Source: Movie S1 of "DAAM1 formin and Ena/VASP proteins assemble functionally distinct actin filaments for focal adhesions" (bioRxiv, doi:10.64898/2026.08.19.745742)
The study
The authors ask how different actin filament populations, marked by α-actinin or by tropomyosin isoforms, are made in human U2OS osteosarcoma cells. They deplete formins or Ena/VASP proteins, and also anchor actin-polymerising proteins artificially on the outer mitochondrial membrane.

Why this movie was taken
It is the live-cell part of the mitochondrial-targeting test. Cells express "Mito-VASP", a TOMM20 targeting peptide fused to zyxin lacking its LIM domains and to mEGFP, designed to bring Ena/VASP proteins to mitochondria through zyxin. They also express TagRFP-α-actinin, a tagged actin cross-linker. Actin itself is not labelled. Left panel: Mito-VASP (inverted grey); middle: TagRFP-α-actinin (inverted grey); right: merge, Mito-VASP blue, α-actinin yellow, overlap whitish. Airyscan microscopy, one frame per 8 s, played at 20 fps (160× real time), clock in seconds. The file seems to hold more than one clip: the printed scale bar is 10 µm at the start and 5 µm at the end, so the clock may restart.

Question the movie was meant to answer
Where is α-actinin relative to the Mito-VASP-labelled mitochondria, and does this change over time?

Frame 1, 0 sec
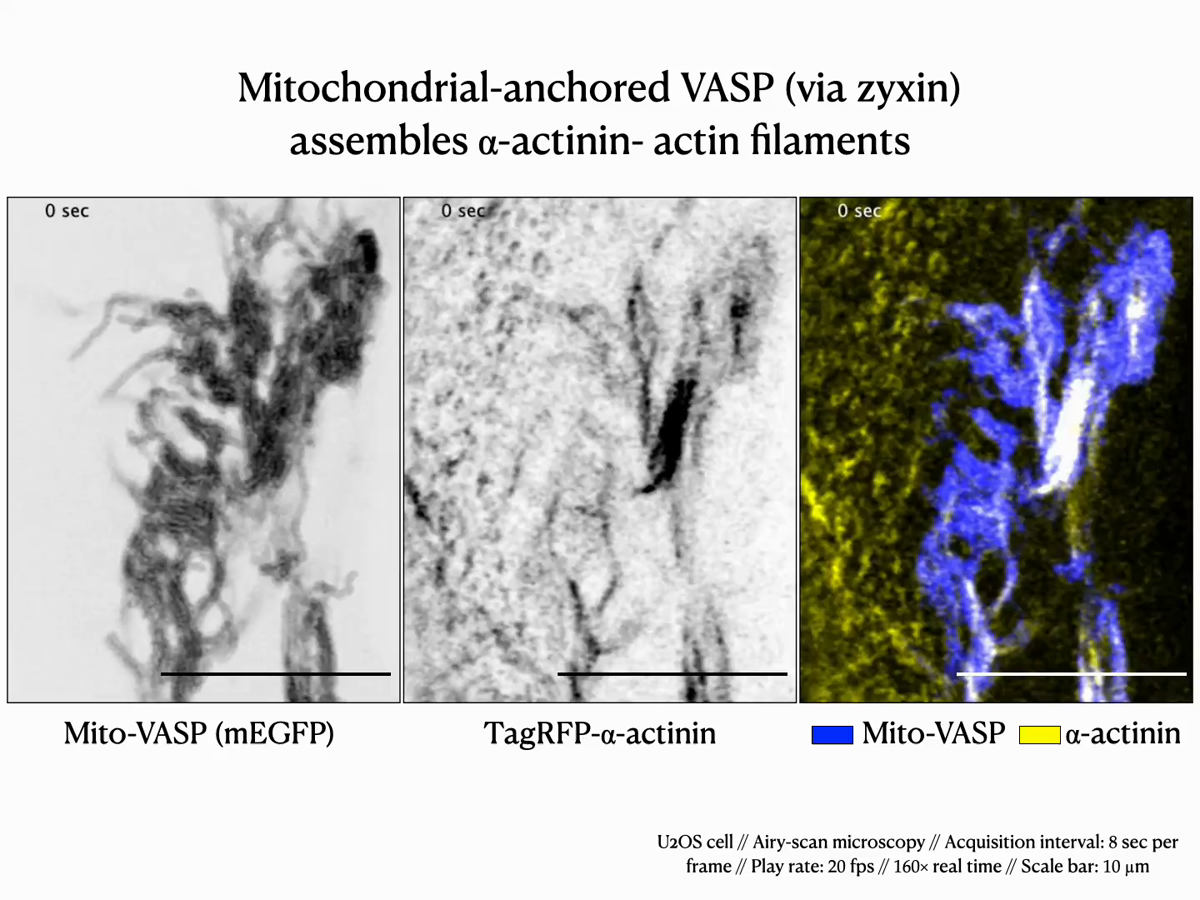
U2OS cells normally build actin filaments at focal adhesions and stress fibres, where zyxin's proline-rich repeats bind Ena/VASP proteins. Ena/VASP tetramers then extend filament barbed ends and protect them from capping, and α-actinin dimers cross-link the filaments into bundles. Here the zyxin fragment lacks the LIM domains that help take it to adhesions, and TOMM20 anchors it on the outer mitochondrial membrane instead. The experiment asks whether this relocated machinery is enough to build α-actinin-bearing actin on an unusual surface.

The system is already well past its starting point. Mito-VASP outlines tubular mitochondria, many packed side by side into thick bundles, probably held together by cross-linked actin or by multivalent zyxin–VASP contacts. α-Actinin is strongly concentrated in one rod about 5 µm long within a mitochondrial bundle, and thinner α-actinin strands run along other mitochondria. Much of the Mito-VASP surface carries little α-actinin, while the mitochondria-poor region beside it holds scattered α-actinin puncta, probably the cell's ordinary actin structures.

Zyxin's N-terminal region is known to bind α-actinin directly, so colocalisation alone does not prove filament assembly. The patchy, elongated pattern suits local filament bundles better than an even coat, but actin is unlabelled and one frame cannot show growth.

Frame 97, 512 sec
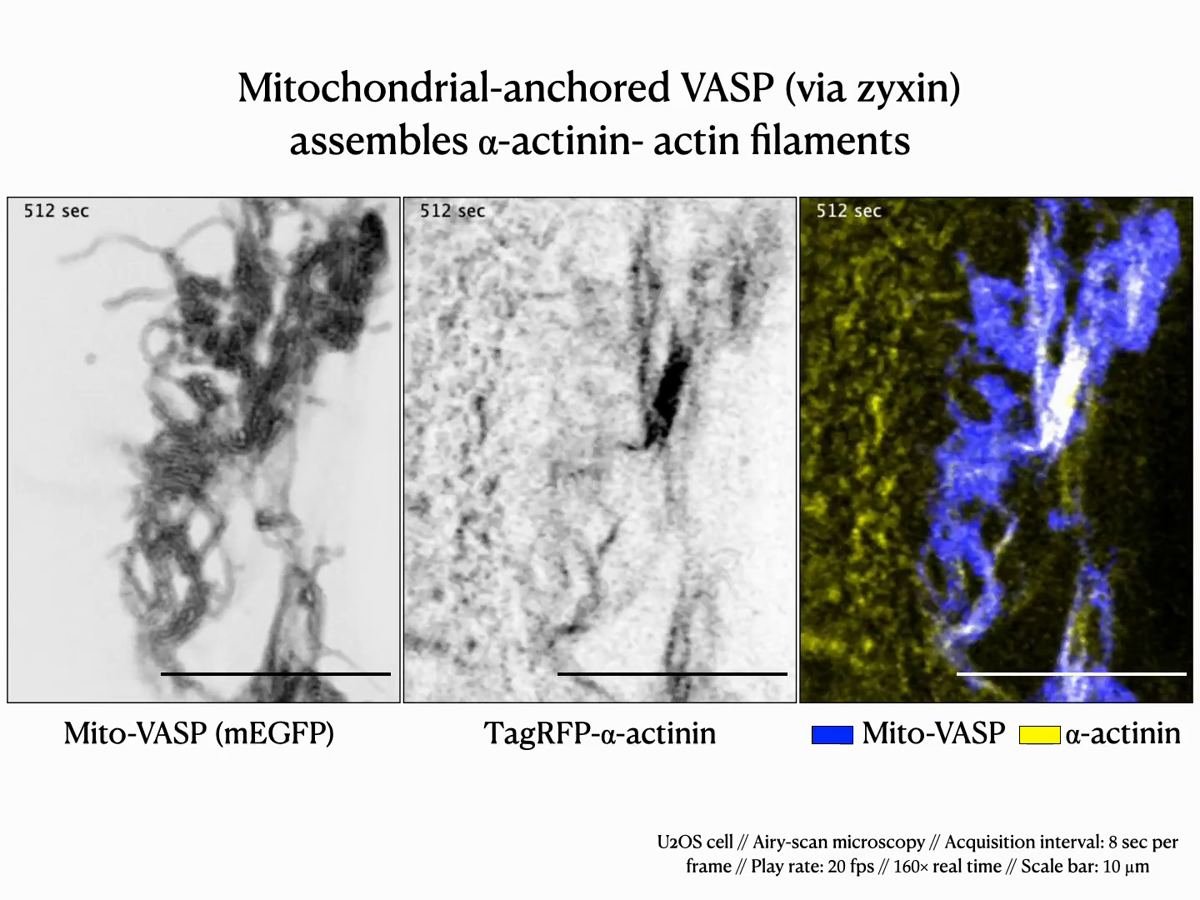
Mitochondria carrying the zyxin-VASP machinery keep their α-actinin for over eight minutes, with no clear net growth. The main rod stays about 4.5–5 µm long and loses only about a tenth of its signal, no more than the α-actinin puncta elsewhere, so bleaching could account for it. The rod moves about 1.5 µm, but the whole field moves by a similar 1.3 µm, so the shift reports cell movement or drift and does not show attachment. In stress fibres α-actinin typically exchanges within tens of seconds to minutes, so the rod may be a steady state of binding, loss and perhaps VASP-driven filament elongation. Stable zyxin binding could also hold it, and saturation of the densest part could hide modest changes.

A separate α-actinin strand runs along the mitochondrial branch beside the rod and meets its lower part, so two bundles already converge here.

The thinner strands are more changeable. Those on the lower mitochondria rearrange as these tubules reshape. Late in the interval, one lower bundle curls into a hook and α-actinin follows the bend, suggesting flexible filaments that move with the membrane. Away from mitochondria, α-actinin puncta keep reorganising, so the cell's ordinary network is still dynamic.

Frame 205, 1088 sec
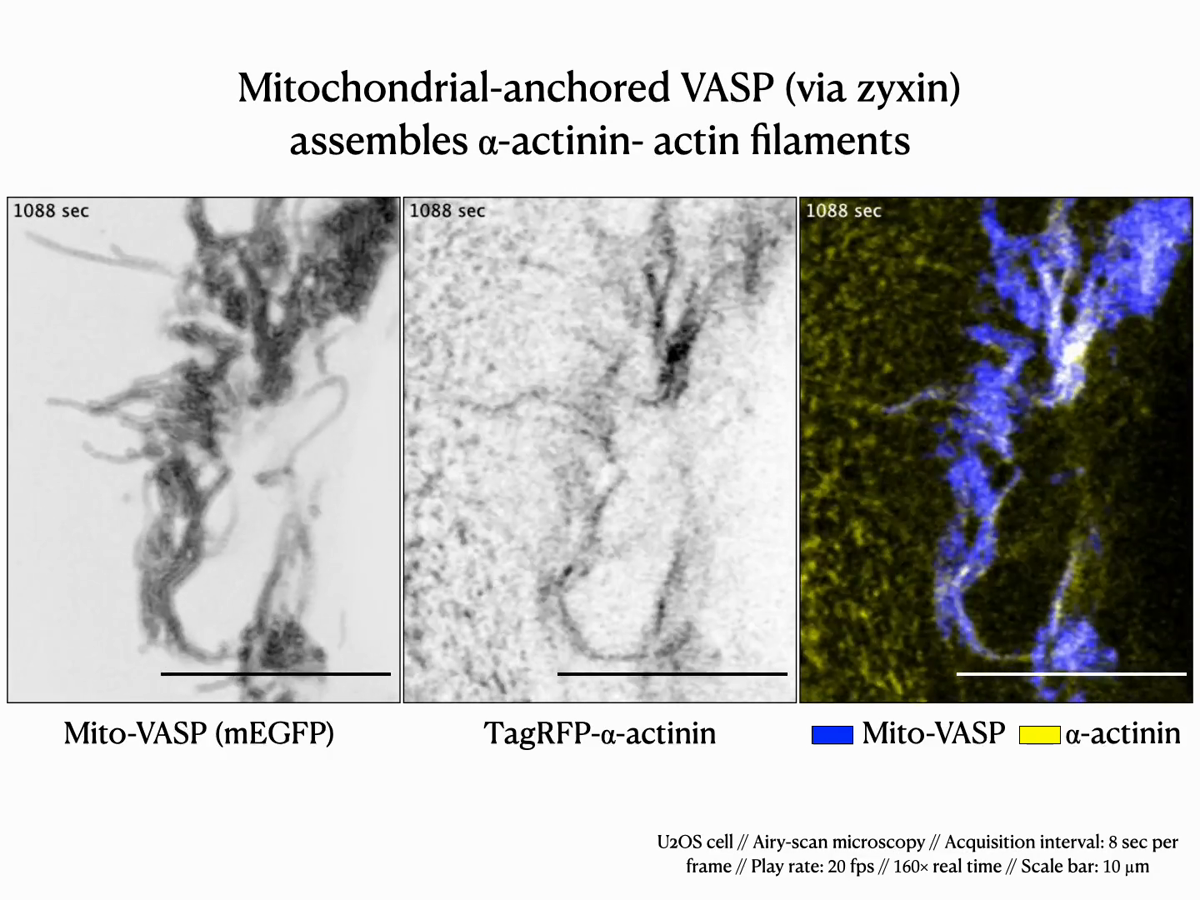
The mitochondria redistribute their α-actinin instead of simply accumulating it. The main rod, steady earlier, loses roughly half its signal and its sharp outline by 1088 s, leaving a dense core about 3 µm long beside the thinner strand that already ran along the neighbouring branch. Probably its filaments disassemble or lose cross-links. Bleaching contributes, since α-actinin puncta elsewhere also fade, but they lose only about a fifth of their contrast. A long-lasting steady state is therefore less likely.

Thin strands persist or extend meanwhile. The lower bundle draws out into a curved tail that reaches the neighbouring mitochondrial cluster, with α-actinin tracing the bend. Mitochondrial tubules also spread sideways from the middle cluster, perhaps pulled by microtubule motors or pushed by actin assembly. Among them a thin α-actinin arc appears at about 832–896 s and fades by 928 s, and a clear strand several micrometres long is present by 1088 s. This late gain fits local VASP-driven assembly, though capture of existing filaments or direct zyxin binding remains possible. Another long tubule stays nearly free of α-actinin, so Mito-VASP's presence alone does not guarantee visible enrichment.

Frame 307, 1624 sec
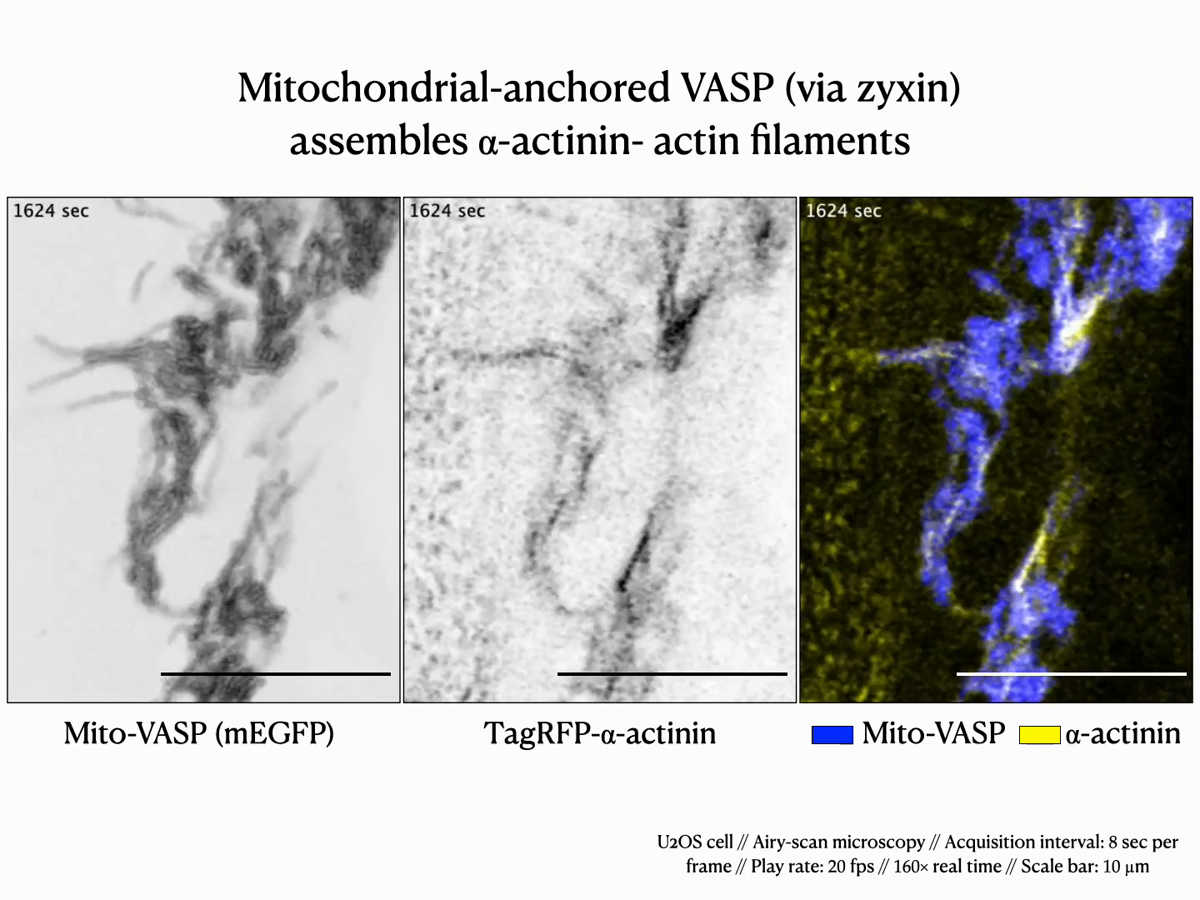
The mitochondria hold on to α-actinin while the cytoplasmic pool fades. Over this interval average α-actinin signal on Mito-VASP membranes falls only slightly, whereas the puncta-rich cytoplasm loses about a third, so relative enrichment rises. Preferential retention on mitochondria fits this, although spillover from Mito-VASP or a changing focal plane could contribute.

Beside the lower cluster, a thin α-actinin strand already present at 1088 s straightens and becomes modestly denser as a rod of roughly 3 µm by about 1450–1490 s, with a fainter tail. Filaments probably zip together, perhaps with new VASP-driven growth. Bleaching would not produce this local gain. Much of the rod lies where Mito-VASP is weak, so direct zyxin binding explains it poorly; filaments bridging or extending off the membrane fit better.

The curved link between the lower clusters also keeps a thin α-actinin trace as its Mito-VASP thins. On the middle cluster, the sideways tubules draw into a tapered bundle, and their α-actinin strand strengthens, most clearly by 1536 s. Either filaments align the tubules or converging tubules bring filaments together.

The original rod fades further and its lower end is lost. What remains meets the long-standing strand on the neighbouring branch, giving a V, so the V reflects loss of one bundle's end and does not show that the rod splayed open.

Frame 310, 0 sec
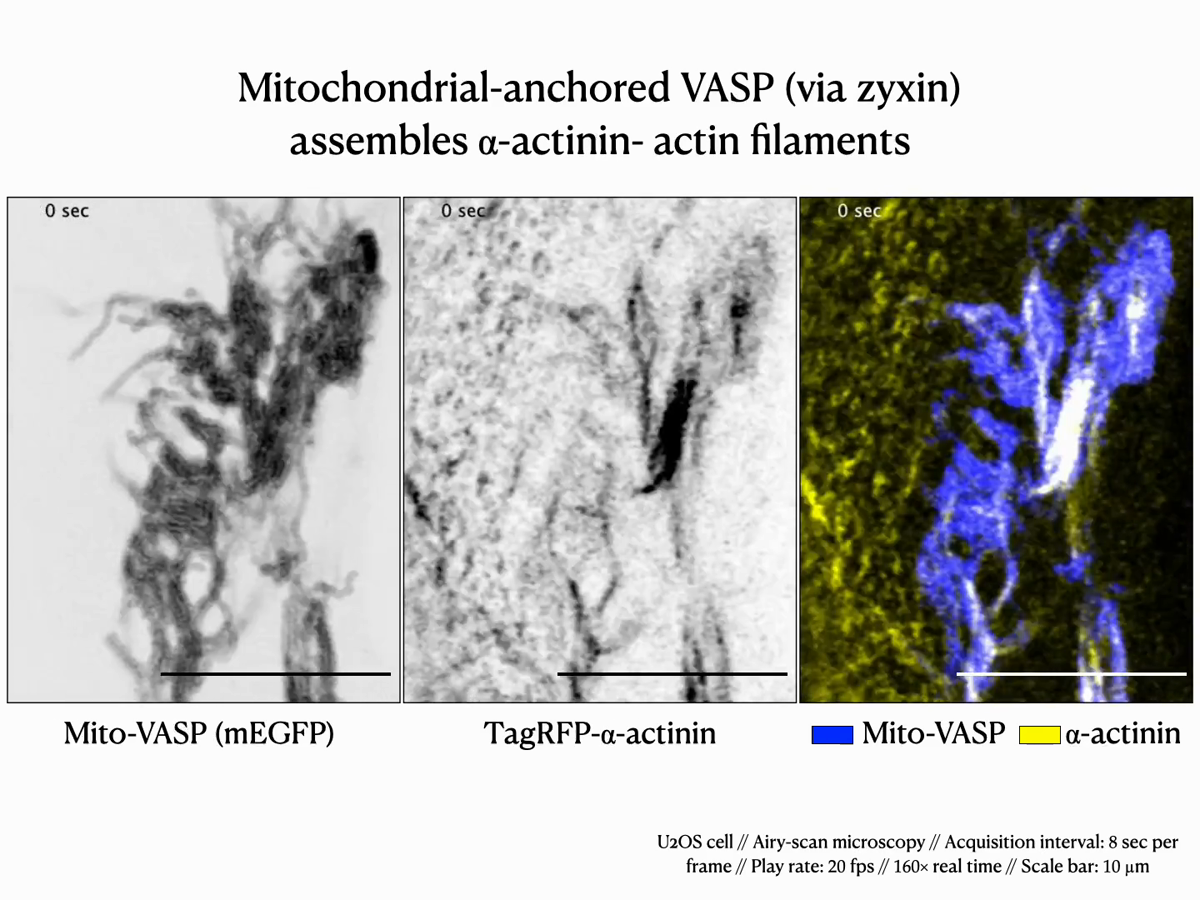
The cell has not rebuilt its rod: the clock has returned to 0 s and the same mitochondrial arrangement noted at the start is back, so the clip is replaying. The jump from 1624 s is not recovery, but it allows a direct comparison across about 27 minutes.

Mitochondria begin with most of their enriched α-actinin in one dense rod about 5 µm long, and end with a shorter, weaker remnant plus strands and a thinner rod elsewhere. A strand along the branch beside the rod is already present at 0 s, and with the shrunken rod it makes the V seen at the end. The rod therefore probably lost filaments or cross-links from its lower end while its neighbour persisted.

The cytoplasm loses about half of its α-actinin signal over the same time, whereas the average on Mito-VASP membranes drops by only about an eighth. Bleaching and cell movement contribute, but bleaching should affect both pools equally, so the mitochondria probably retain or recruit α-actinin preferentially; some spillover from Mito-VASP cannot be excluded.

The lower mitochondrial bundles already carry parallel α-actinin strands at 0 s, and a faint strand runs from the rod toward them. Gathering of these filaments could explain much of the later lower rod. The start of assembly itself remains unseen.

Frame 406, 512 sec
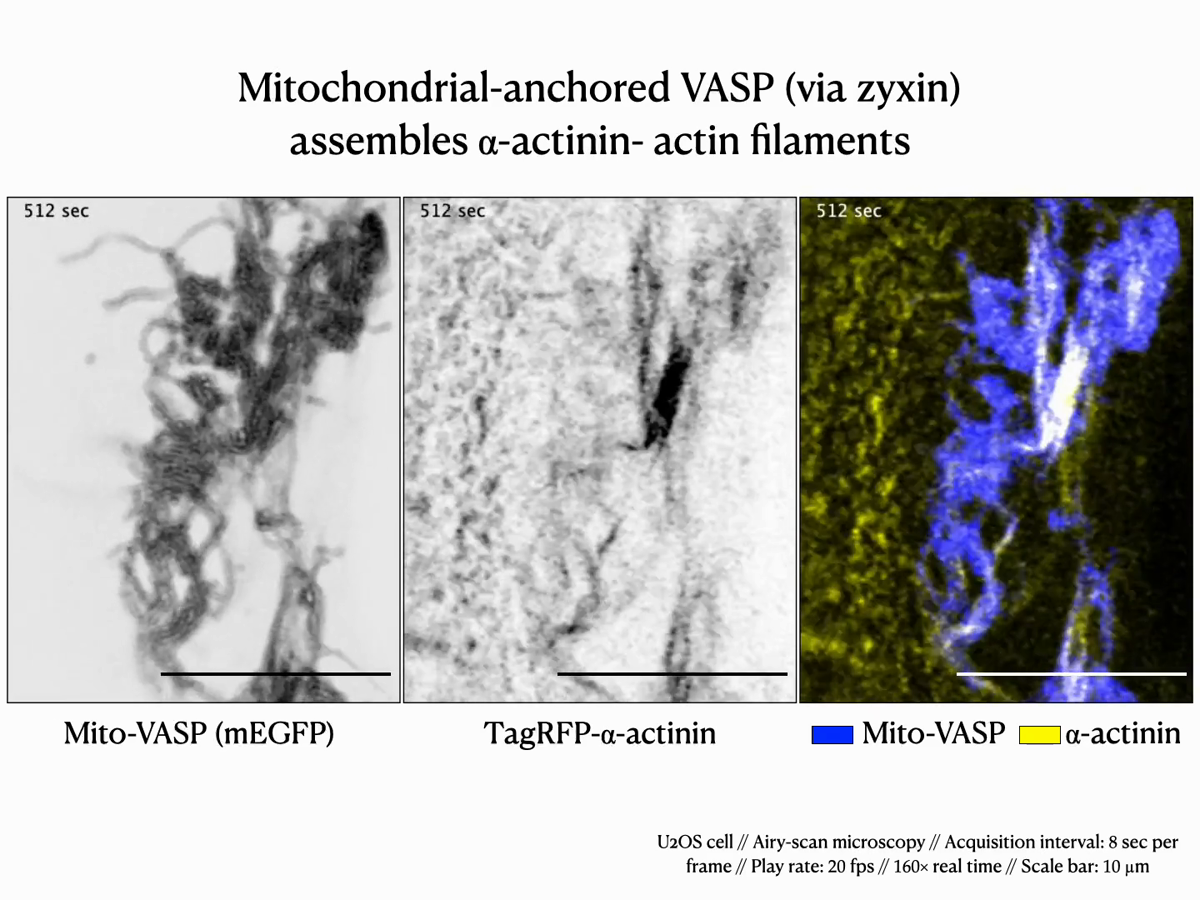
The mitochondria repeat the first 512 s because the clip is replaying, so this is no independent evidence that the rod is stable. The second look does refine two points.

Neighbouring mitochondria, including a small clump with little α-actinin, shift in the same direction as the rod, and the whole field moves by about 1.3 µm. Cell movement or drift therefore carries them all, and the shared movement says nothing about whether filaments tether the rod to its bundle.

In the lower cluster beneath the rod, two or three parallel α-actinin strands lie partly between mitochondria, where Mito-VASP is weak, as they draw from a column into a tapered group by 512 s. α-Actinin-cross-linked filaments probably bridge these membranes, with VASP tethering their ends. The strands come closer together as the membranes converge, which supports gathering of existing filaments, although slow VASP-driven elongation could still contribute.

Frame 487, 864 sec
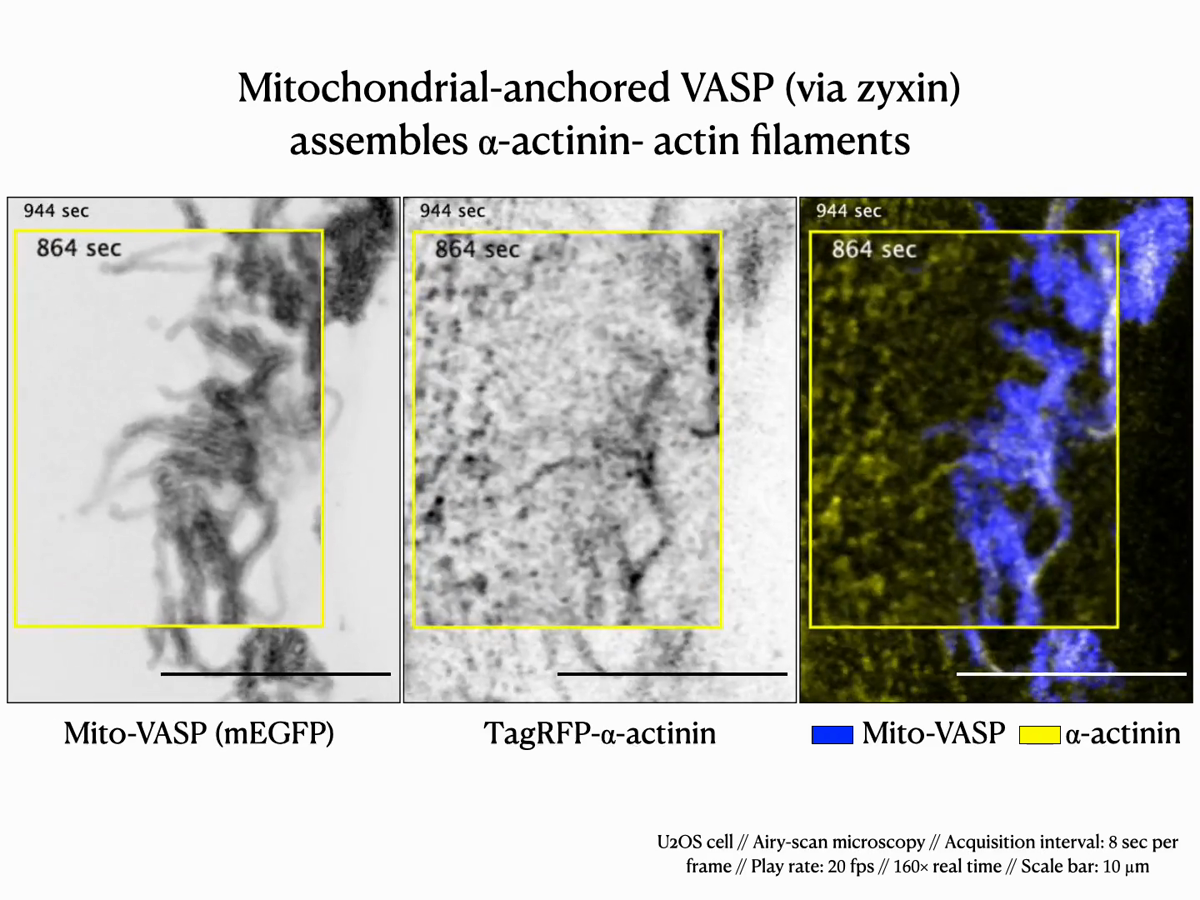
The middle mitochondrial cluster is sending tubules sideways into the puncta-rich cytoplasm, pulled by microtubule motors or pushed by actin assembly; the movie reports neither. One tubule projects clearly by about 704–736 s and several fan out by 864 s. Before the fan forms, at about 704–752 s, short α-actinin lines run across the cluster parallel to its stacked tubules, so filaments probably already lie between aligned membranes.

By 832–864 s one thin α-actinin strand curves outward from the cluster. It lies largely between the fanned tubules rather than along one of them, while neighbouring tubules carry little. Filaments could have elongated from VASP and then been left as tubules moved, or a filament bundle from the cytoplasm could have been captured. The enlargement also raises contrast, so the strand's darkness does not itself show new assembly, but it is visible at the original magnification too.

Along the tubule loop below, the α-actinin seen at 512 s persists as the mitochondria shift, suggesting continued attachment or local renewal. Meanwhile the main rod narrows and weakens, already visibly by 656 s, consistent with gradual loss of cross-linked filaments plus bleaching.

